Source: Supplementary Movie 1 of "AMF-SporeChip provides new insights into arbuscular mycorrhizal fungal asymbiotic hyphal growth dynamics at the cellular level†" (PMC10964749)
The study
The authors build a transparent PDMS-on-glass microfluidic device that traps spores of arbuscular mycorrhizal fungi and keeps their hyphae in a thin layer, then film spores and hyphae without a host plant (asymbiotic stage).

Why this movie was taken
It is part of the germination assay used to test the device, in which three Rhizophagus strains are compared. This one is Rhizophagus irregularis MUCL 41833. Spores were taken from root-organ cultures, cut out with pieces of their hyphae still attached, and flushed into channels filled with liquid medium lacking sucrose. Single panel, phase contrast, no fluorescent marker reported for this movie; the paper treats phase-bright material as cellular contents. One spore in a microchannel is filmed, one image every 15 min for 19 h 15 min. Clock is hh:mm:ss; how long after loading it starts is not stated. Scale bar 100 µm.

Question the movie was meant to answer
What do a spore of this strain and its attached hypha do over time in the device, and, if there is new growth, where does it arise and what form does it take?

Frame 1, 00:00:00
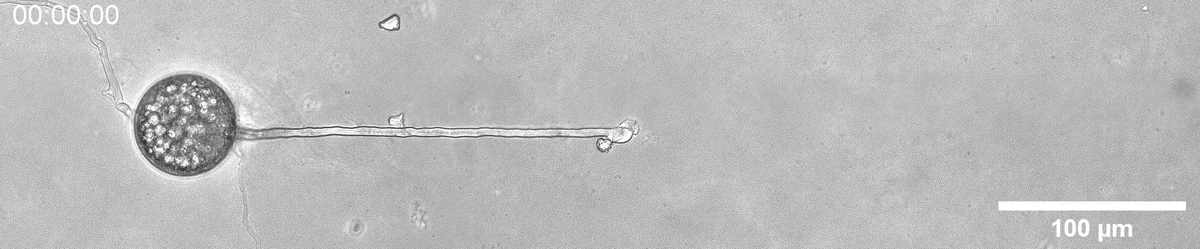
The system is a single *Rhizophagus irregularis* spore with its subtending hypha, the stalk on which it formed. In other work, these spores are known to be coenocytic, with hundreds to thousands of nuclei sharing one cytoplasm, and to be packed with triacylglycerol and some glycogen. The fungus lacks its own cytosolic fatty acid synthase (PMC6007072) and normally gets lipid from a host root, so without a plant any growth must be paid for from these stores. Germination in this genus usually proceeds through the subtending hypha: reserves, nuclei and organelles move into the tube while vesicles deliver wall and membrane to a growing tip. The experiment asks whether this spore restarts growth, and whether from the spore wall, along the old hypha or at its cut end.

The spore looks intact and stocked: it is round, about 56 µm across, and crowded with phase-bright globules, probably lipid, though large ones are sparse beside the hyphal attachment. Its hypha runs straight for about 200 µm. The lumen is phase-bright and faintly streaked, so it probably still holds cytoplasm. The far end swells into a rounded body with a second body against it and a separate particle beside it; living cytoplasm, extruded contents and cutting debris cannot yet be told apart. Finer filaments touching the spore are probably old hyphal remnants. No new tip is identifiable, and one frame cannot show viability or dormancy.

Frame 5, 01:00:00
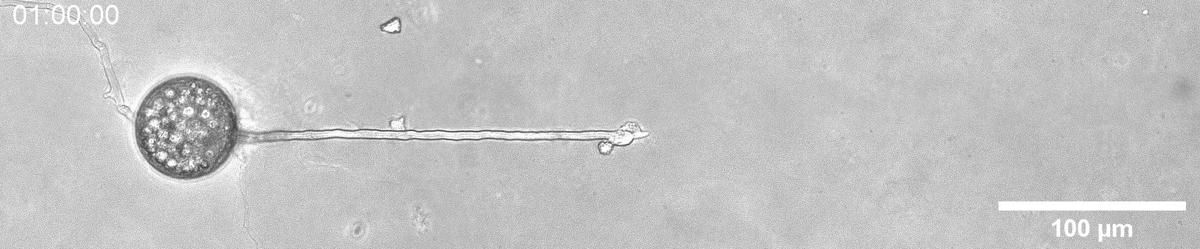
The severed end of the subtending hypha appears to be restarting growth. The rounded body there held its outline for about half an hour, then formed a small point by 00:45 that lengthened along the hypha's axis by 01:00, reaching roughly 5 µm beyond the original end. This order suggests that the fungus first sealed the cut and then set up a polarized site, where vesicles add membrane and wall material and turgor pushes the soft new wall outward. So at least part of the terminal material is probably living. Extruded cytoplasm is not yet ruled out; sustained extension would exclude it.

The spore keeps its size and its store of globules. These look rearranged from frame to frame, but the focus also shifts strongly in this first hour, so cytoplasmic movement cannot be separated from refocusing here. No net loss of reserves is evident, and neither the spore wall nor the hyphal flank shows a new outgrowth.

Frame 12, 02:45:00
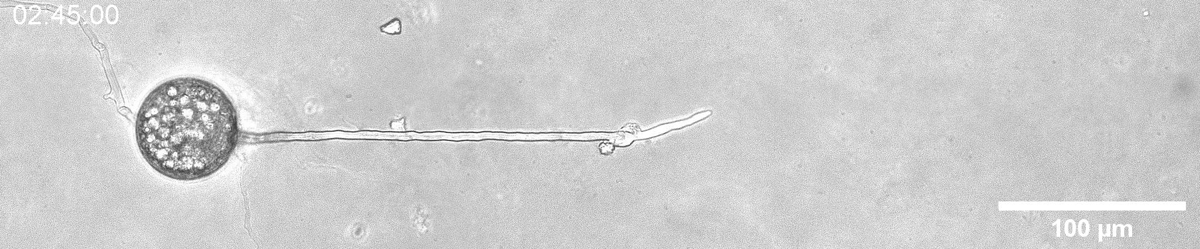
The fungus has resumed polarized growth from the cut end of its subtending hypha. Sustained extension excludes passive leakage, so the terminal body is at least partly living. The new tube gained about 35 µm, speeding up from roughly 15 µm/h in the first half hour to a steady 23 µm/h after 02:00, as if the tip's vesicle supply took time to establish. Bends in the tube's flanks stay put while the rounded apex moves on, so wall expands at the tip and stiffens behind it. The tube veers slightly off the old axis and stays unbranched.

Its lumen is strongly phase-bright, which suggests cytoplasm filling the tube as it forms. The older hypha behind it keeps its own phase-bright lumen, so it is not visibly emptying into the new growth and is probably replenished as cytoplasm moves forward.

Spore globules keep regrouping without spore shrinkage. The new tube holds under 1% of the spore's volume, so visible depletion is not expected, and the spore's contribution remains inferred.

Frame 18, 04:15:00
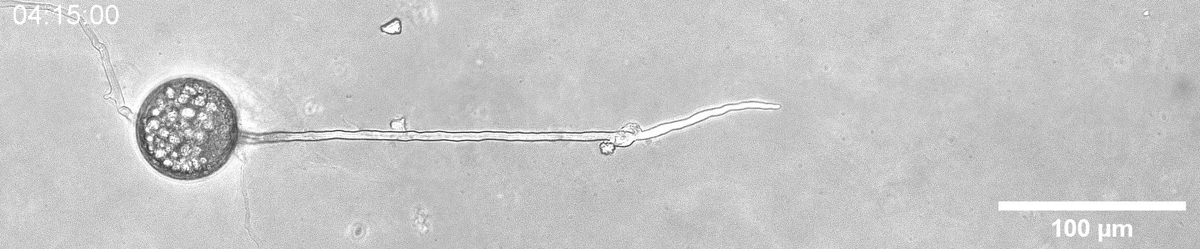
The new hypha keeps extending, and its tip now repeatedly changes heading and speed. It added about 37 µm in 90 min: near 20 µm/h for the first half hour, as the apex swung away from the old axis, then about 28 µm/h until 04:00 as it swung back, then roughly 25. The average is close to that of the previous interval, so supply is holding up. The kink left by the 03:15 turn stays in place as the apex moves on, recording past tip positions. Probably the vesicle cluster that steers the apex drifted off centre and was repositioned; a passing obstacle or chemical cue is possible, but none is visible.

The tube narrows from about 5 µm to 3–4 µm, so each micrometre costs less wall and cytoplasm. Its lumen stays phase-bright to the apex with no visible septum, consistent with continuous cytoplasm fed from behind. It remains unbranched.

Spore size is unchanged. Its globules look sharper, but their typical size has not changed, so a shift in focal level explains this better than lipid coalescence.

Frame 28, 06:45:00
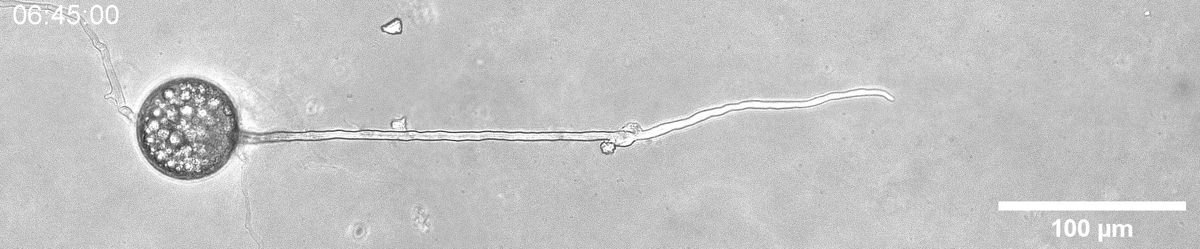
The fungus keeps its tip growing at an almost constant rate while repeatedly re-aiming it. The new hypha gains about 62 µm in 2.5 h: near 24 µm/h until 06:00, including a turn away from the stalk's axis between 05:00 and 05:30 that is mostly straightened out by 06:00, then roughly 26–28 µm/h as the apex swings about 35° the other way by 06:45. Neither turn is accompanied by a measurable loss of speed so far, so direction and vesicle supply may be controlled separately. No obstacle is visible at either bend, and the opposite turns fit an apical growth centre that drifts and is corrected better than steady attraction to a source.

Earlier bends stay fixed, and the tube holds at 3–4 µm wide, so its narrowing has nearly levelled off. It remains phase-bright, without a visible septum or branch.

The tube, now about 140 µm long, still holds only around 2% of the spore's volume, consistent with the unchanged spore size. The globules keep the same typical size as they regroup, so there is no sign of lipid being broken down into smaller droplets or merging.

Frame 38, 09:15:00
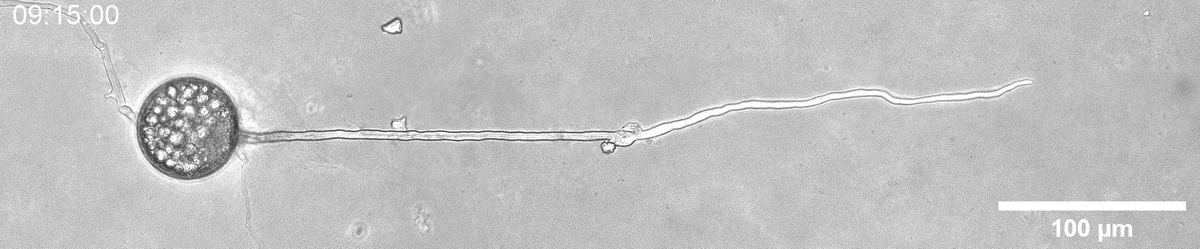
The fungus is now speeding up its tip growth, after one brief slowing. The new hypha gains about 76 µm in 2.5 h. As the apex recovers from its sharp swing and levels off, it drops to about 18–20 µm/h between 07:00 and 07:15, then returns to 24–27 µm/h until 08:00. From then on it extends at 34–40 µm/h. So a turn can cost speed for a short time, though the link rests on one frame interval. Width stays near 3–3.5 µm, so the apex must be adding wall and membrane faster rather than stretching the same supply over a thinner tube. Probably the lengthening cytoplasm now sends more vesicles to the tip, as happens in other young fungal hyphae; a small temperature rise could also do this.

Steering continues. After 08:45 the apex turns about 20° away from the stalk's axis and eases back by 09:15, this time without clear slowing.

The hypha, about 220 µm long, now rivals the parent stalk. It remains phase-bright throughout, unbranched and without visible septa, so no cytoplasmic retraction is evident. It holds only about 3% of the spore's volume, and the spore's size is unchanged. The area beside the hyphal attachment, poor in large globules from the start, is almost free of them by 08:45 while its neighbours stay sharp.

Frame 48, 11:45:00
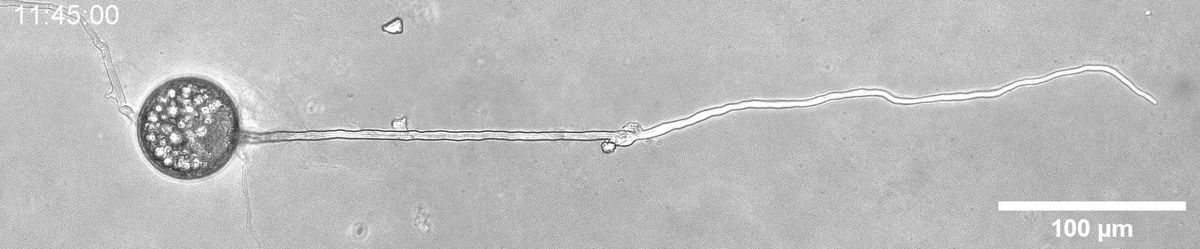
The fungus extends fast until about 11:00, then its tip stalls. The hypha gains roughly 73 µm before the stall: 37–39 µm/h until 10:00, then 45–48 µm/h until 10:45, the fastest growth so far, and about 35 µm/h in the last quarter hour. After 10:00 the apex swings about 50° the other way, its sharpest turn yet, and speeds up as it does so. From 11:00 to 11:45 it advances about 1 µm.

So abrupt a stop, with spore size unchanged and globules plentiful, argues against exhausted reserves. More likely the apex has lost its organised vesicle delivery or met something out of focus or invisible; no barrier is evident at the tip. The stall comes well after the turn, so the turn itself is not an obvious cause. A pause and permanent arrest look alike at this point.

The hypha, about 290 µm long, stays phase-bright with no visible septum, emptying or branch, so the cytoplasm has not visibly withdrawn. The spore's hypha-facing side, sparse in large globules from the start, now forms a clear, finely granular zone beside sharp neighbouring globules, so globules have probably moved away from or been used near the attachment.

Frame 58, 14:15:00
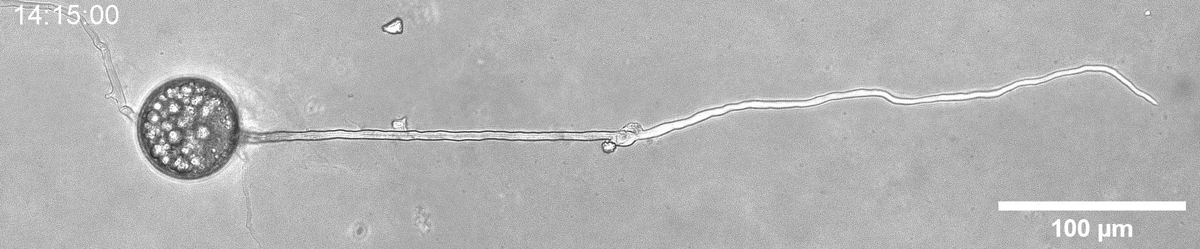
The fungus's growing tip stays arrested, but its apex changes shape. It stays bluntly rounded until 13:45; from 14:00 to 14:15 it draws out into a fine point projecting at most about 1 µm. Probably a small patch of apical wall has yielded or a weak, narrow growth site has formed; this is far from the 45–48 µm/h before the stall, so the stop has lasted just over three hours and is more than a brief hesitation. The likeliest failure is at the tip, through lost vesicle focusing or a wall that has stiffened there; an unseen obstacle remains possible. Globules in the spore keep shifting about as much as during growth, which fits a living spore, though passive jostling cannot be excluded.

Elsewhere in this study, hyphae of this strain that withdraw their cytoplasm leave stretches that are visibly empty, with the phase-bright lumen gone. This hypha shows no such change: it stays phase-bright with no visible septum, and has not branched behind the apex.

The globule-poor, finely granular zone beside the hyphal attachment persists while neighbouring globules stay sharp, so it is not a focus effect. It may be a vacuole or lipid-poor cytoplasm; it does not prove reserve use, as spore size is unchanged.

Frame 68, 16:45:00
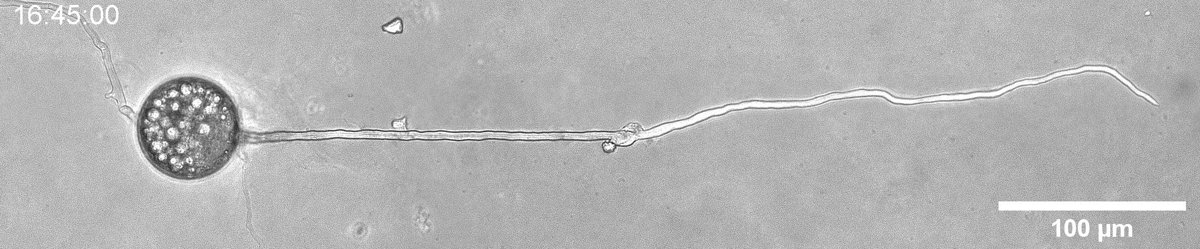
The fungus keeps its growing tip arrested, now for nearly six hours: the apex has not measurably advanced since 14:15. The fine point that formed at the apex then is still there, neither lengthening nor rounding off. So the narrow site has neither become a working tip nor been smoothed away, and the movie does not yet say whether the arrest is permanent. The fungus has not bypassed the stalled apex with a side branch or a second outgrowth from the stalk or spore.

The hypha keeps its width and its phase-bright lumen to the tip, with no visible septum, so it shows no sign of collapse or of the cytoplasmic withdrawal known from host-deprived AM hyphae.

Inside the spore, many large globules hold their places while small ones near the hyphal attachment rearrange, with no consistent flow into the hypha; passive jostling could explain part of this. The globule-poor zone persists and extends along the side of the spore below the attachment, but spore size is unchanged and reserves remain plentiful, again arguing against starvation.

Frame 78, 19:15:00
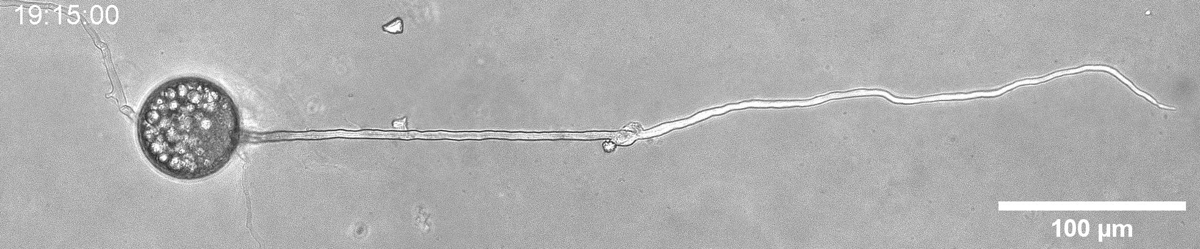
The fungus restarts growth at its own arrested apex after about seven hours of near-standstill. By 18:00 the fine point at the apex has swollen into a small bead, about 2 µm beyond the old end and joined to it by a narrow neck. The bead creeps about 1 µm further by 18:45, then draws out into a tube that gains nearly 7 µm by 19:15, reaching about 20 µm/h in the last quarter hour. A slow start followed by acceleration also marked the first outgrowth from the cut end, so the apex probably has to rebuild its vesicle supply again.

The new stretch is thinner than the tube behind it and bends about 20° from the old heading. The constricted neck suggests that a small patch of a partly stiffened apical wall yielded, and that growth came through it; squeezing past an unseen obstacle would also fit.

The hypha stayed phase-bright and unbranched throughout, so the arrest was a reversible pause, with cytoplasm apparently kept in place. The spore keeps its size and ample globules, though its globule-poor zone persists around one large globule. Whether the restart lasts cannot be told here, as the movie ends.

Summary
A *Rhizophagus irregularis* spore is a walled, probably lipid-filled store that, without a host, must pay for growth from its reserves. Here the fungus reactivated the cut end of its subtending hypha: a point formed there by 00:45 and became a polarized tip. The tip added wall at its apex while earlier bends stayed fixed behind it, growing at about 15 µm/h at first, mostly 20–30 µm/h until 08:00, then 34–40 µm/h, with a peak of 45–48 µm/h between 10:00 and 10:45. It changed heading repeatedly, with at most brief slowing, leaving a gently winding, unbranched hypha about 290 µm long by 11:00. The tip then stood nearly still for about seven hours, yet the hypha stayed phase-bright, with no visible septum or emptying. During the arrest its blunt apex drew out into a fine point (14:00–14:15), which became a necked bead by 18:00 and then a thinner tube, bringing the hypha to about 300 µm by 19:15. The spore kept its size and plentiful globules. The old stalk holds about as much volume as the whole new hypha and did not visibly empty, so the spore probably supplied much of the new contents, though no directed transport was resolved.

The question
The movie answers clearly where growth arises and what form it takes. New growth comes from the severed end of the subtending hypha, not from the spore wall or hyphal flank (00:00 to 02:45). It forms a single, thin, gently winding hypha, narrowing from about 5 to 3–4 µm and then about 3 µm, without branches or visible septa (09:15, 14:15). The dynamics are also clear: start, acceleration, arrest from about 11:00, and restart by 18:00. Only partly answered is what the spore does: its globules rearrange, but their identity and use are unproven. This movie ends too early to show whether the restart lasts, but a companion movie (Supplementary Movie 10) evidently begins with the same spore and hypha shortly afterwards, and there the tip continues at about 50 µm/h across the channel. One spore cannot establish what is typical of the strain. Growth through the subtending hypha is the usual route of germination in this genus, but cut hyphae of this species can also germinate by themselves (PMC11570285), so the movie does not separate the spore's own activation from regrowth of its stalk.

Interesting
1. The arrested apex recovered after about seven hours, through a narrow neck, without visible cytoplasmic withdrawal or branching. In the companion movie this same hypha later empties stretches beside a pillar, so it can withdraw; and its wider view shows no pillar where the tip paused. This may be a reversible pause that keeps the cytoplasm ready, or an unseen small obstacle overcome. The pause is certain; its cause is not. Labelling tip vesicles (for example FM4-64) and filming many hyphae in obstacle-free channels would test this.

2. The apex turned in alternating directions, up to about 50°, slowing briefly around some turns (03:00, 07:15) and speeding up through the sharpest. Heading and vesicle supply may be controlled partly separately, with a growth centre that drifts and is corrected. I am confident of the turns, less so of the separation. Tracking vesicle-cluster position against heading, with and without imposed chemical gradients, would test it.

3. A zone beside the hyphal attachment was already poor in large globules at the start, cleared further as the hypha grew, and went on enlarging through the arrest. It may be a vacuole or locally mobilised lipid; its growth during the arrest means it is not simply tied to extension. I am fairly sure it is real, unsure of its meaning. BODIPY lipid and vacuole dyes with 3D imaging, comparing growing and non-growing spores, would distinguish these.

